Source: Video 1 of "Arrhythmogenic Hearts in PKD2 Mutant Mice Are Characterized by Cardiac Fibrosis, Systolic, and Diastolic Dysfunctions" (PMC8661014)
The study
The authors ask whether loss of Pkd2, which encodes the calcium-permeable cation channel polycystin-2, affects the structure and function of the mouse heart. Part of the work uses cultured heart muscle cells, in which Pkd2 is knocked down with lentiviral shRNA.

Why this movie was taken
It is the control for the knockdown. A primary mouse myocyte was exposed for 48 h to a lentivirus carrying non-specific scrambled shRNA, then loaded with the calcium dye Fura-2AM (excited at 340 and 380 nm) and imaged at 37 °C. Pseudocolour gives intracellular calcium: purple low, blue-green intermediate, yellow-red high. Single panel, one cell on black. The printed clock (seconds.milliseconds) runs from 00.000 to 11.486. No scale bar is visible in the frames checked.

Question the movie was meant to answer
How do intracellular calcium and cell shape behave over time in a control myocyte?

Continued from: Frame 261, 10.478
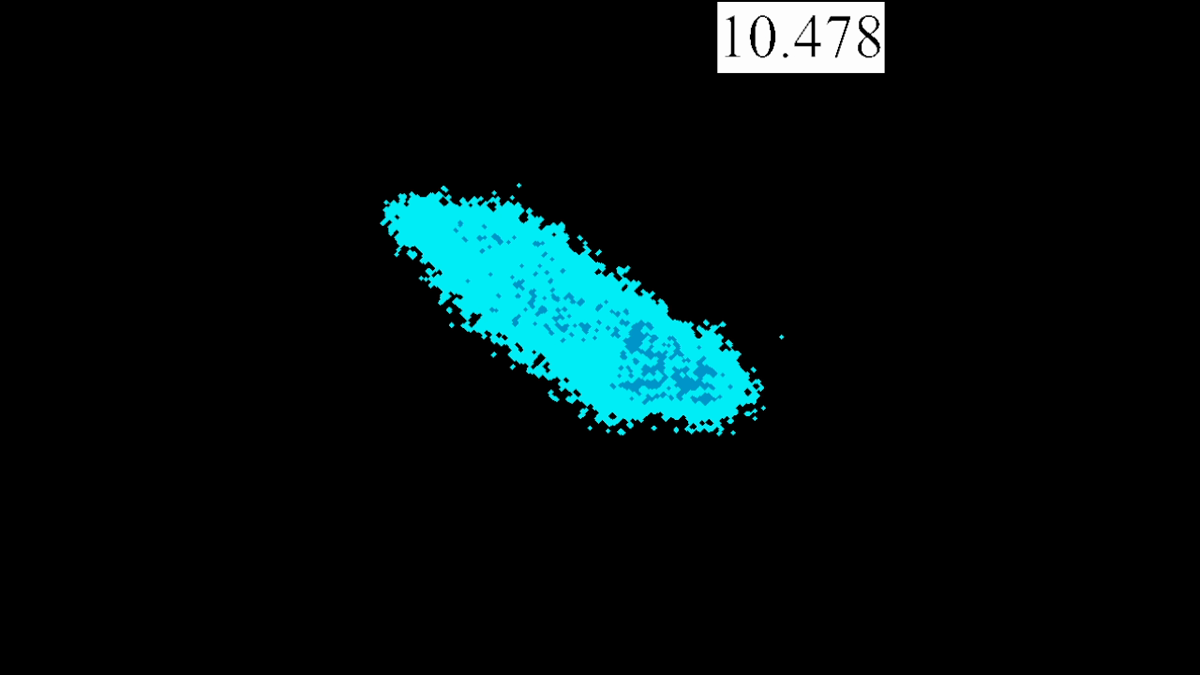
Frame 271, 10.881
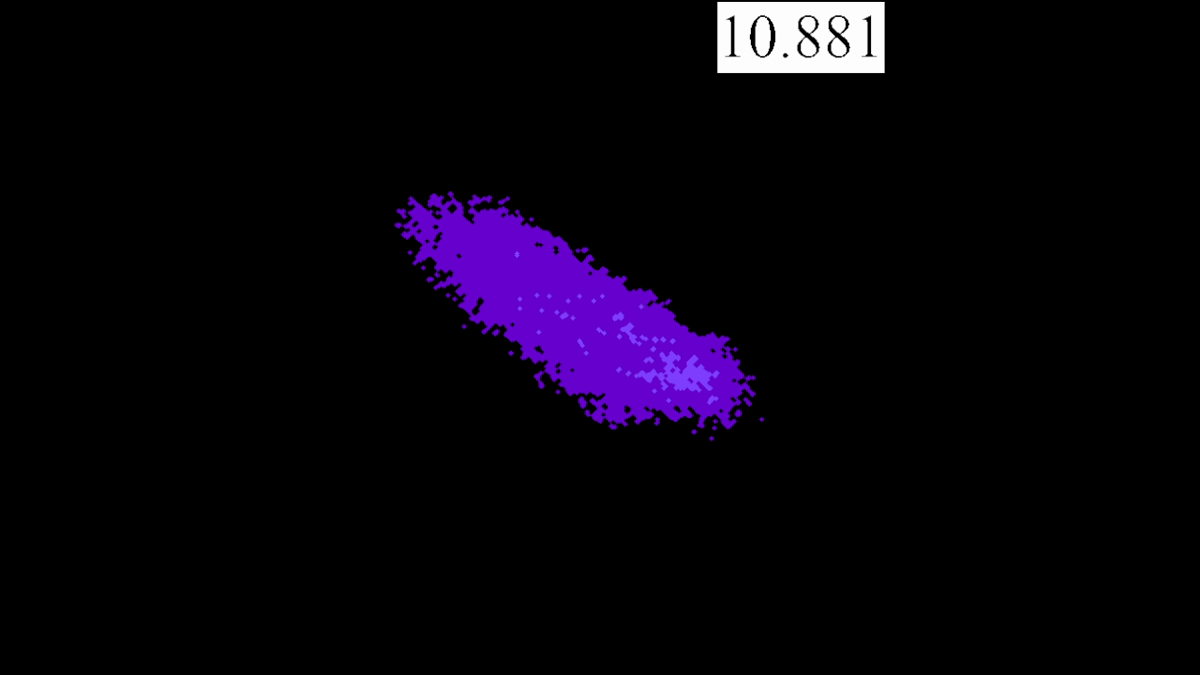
The myocyte has brought calcium back to rest after the second transient: Fura-2 falls from lower-intermediate to the upper part of the low range at 10.680, then to the resting level by 10.881, evenly from tip to tip. The sampled fall from peak takes about 1.0 s, as in the first transient, though calcium lingers slightly higher at 0.8 s. The cell returns to the level it settled at after the first transient, which is above the one it held in the opening second. That supports a small, lasting rise in diastolic calcium, or a drift of the ratio baseline, rather than a cell that began loaded.

The cell shortens abruptly between 10.478 and 10.680, by about 6%, with both tips drawn inward, and does not relengthen by 10.881. Part of the change is a fainter, ragged margin, but the cell is about 7% shorter and 10% wider than at 04.836, when its outline covered nearly the same area. Dimming alone cannot do that. The step comes 0.6–0.8 s after the sampled calcium peak, while calcium is falling, so it is either a very late mechanical response or loss of hold at an attachment. The central region near one end keeps its offset, while the other thins to scattered spots.

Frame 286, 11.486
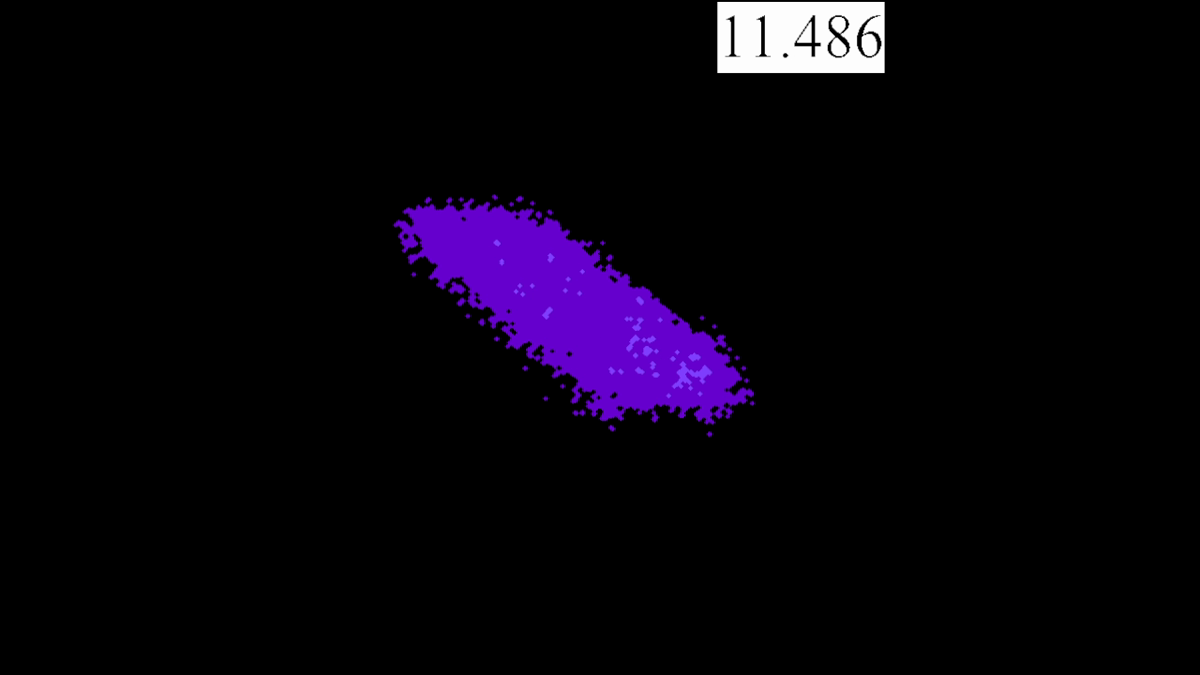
The myocyte ends the recording in diastole: after the second transient, Fura-2 stays at its post-transient resting level for about 0.6 s, tips included, with no third release. SERCA and the sodium-calcium exchanger are probably close to balance with leak and entry again. Settling at the same level after both transients makes it this cell's resting state for most of the movie, one step above where it began.

The higher spots near one end thin to a scatter by 11.083 while the other region thickens, then partly recover. The two regions can therefore vary separately, so local noise over a small fixed offset contributes alongside changes in total signal.

The shortened cell does not relengthen. It is about 15% shorter than at the start and no narrower. At 11.083 its outline covers the same area as at 05.440, yet it is about 13% shorter and 14% wider, so lost margin is not the cause. Slow contracture under slightly raised calcium is one possibility, and recoil of a detaching cell is another.

Overall, this control cell shows two reversible, cell-wide transients with sampled peaks about 7.9 s apart, no twitch and relengthening with either, and a slow shortening that outlasts both. Whether that timing is physiological remains unresolved.

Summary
In heart muscle cells generally, excitation opens L-type calcium channels, ryanodine receptors release stored calcium, and SERCA and the sodium-calcium exchanger then remove it. In this control myocyte, Fura-2 reports low calcium until about 1.0 s, a cell-wide rise to a sampled peak at 02.015, and clearance by 03.022. The cell then rests for nearly 6 s, and a second transient begins at 08.866–09.067, peaks near 09.873 at a slightly higher level and clears by 10.881. Both rise and fall from tip to tip without a front, which fits release throughout the SR. The display shows only one level for the cell body in any frame, so this uniformity is coarse, and the trigger is unseen.

After each transient the cell settles at the same resting level, one step above its opening one. Over the recording it also becomes about 15% shorter without narrowing.

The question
The movie answers this partly. Calcium behaviour is clear qualitatively: low at 00.000, high at 02.015, low at 04.836, near the high range again at 09.672 and low at 11.486. The two cycles are reversible, cell-wide and similar in course, each taking about 1.0 s from rest to sampled peak and about 1.0 s back, with decay mostly slightly slower than rise. True kinetics remain uncertain because samples are about 0.2 s apart, pacing is unstated and the scale is uncalibrated.

Shape is answered less well. No twitch and relengthening follows either transient. The cell slides along its axis by about 2% of its length near 05.2, shortens slowly while calcium is low, and shortens by about 6% in one step at 10.680 as calcium falls. One control cell cannot show what polycystin-2 contributes. In the paper's Pkd2 knockdown recording rises begin about 2.5 s apart, against 7.9 s here, but that is also a single cell.

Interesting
1. *Slow shortening.* Outline signal fluctuates, but frames with equal outline area settle the point: between 05.440 and 11.083 the cell becomes about 13% shorter and 14% wider. With a possible small rise in resting calcium, this could mean slow contracture; detachment and recoil could also explain it. Confidence: high for shortening, low for contracture. Test with simultaneous brightfield sarcomere length, then myosin inhibition.

2. *Slow, widely spaced transients without phasic contraction.* Rises last about a second, and peaks are about 7.9 s apart. Slow spontaneous cycling or aliased fast beats could explain the timing. Dye buffering could explain the missing twitch, since 5 µM Fura-2 cut shortening of mouse myocytes by about 80% (PMC10659987). Confidence: high in the displayed pattern, low in mechanism. Test with fast line scans, known pacing, lower dye loading, and caffeine or SERCA inhibition.

3. *Two central regions with higher ratios.* They recur at rest and during both transients. At rest their extent rises and falls almost exactly with the area of the outline, so their flicker reflects total dye signal more than calcium. The fixed offset could be two nuclei, compartmentalised dye or a thickness effect. Confidence: moderate for a fixed source, low for its identity. Test with nuclear stain, confocal imaging and in-cell ratio calibration.

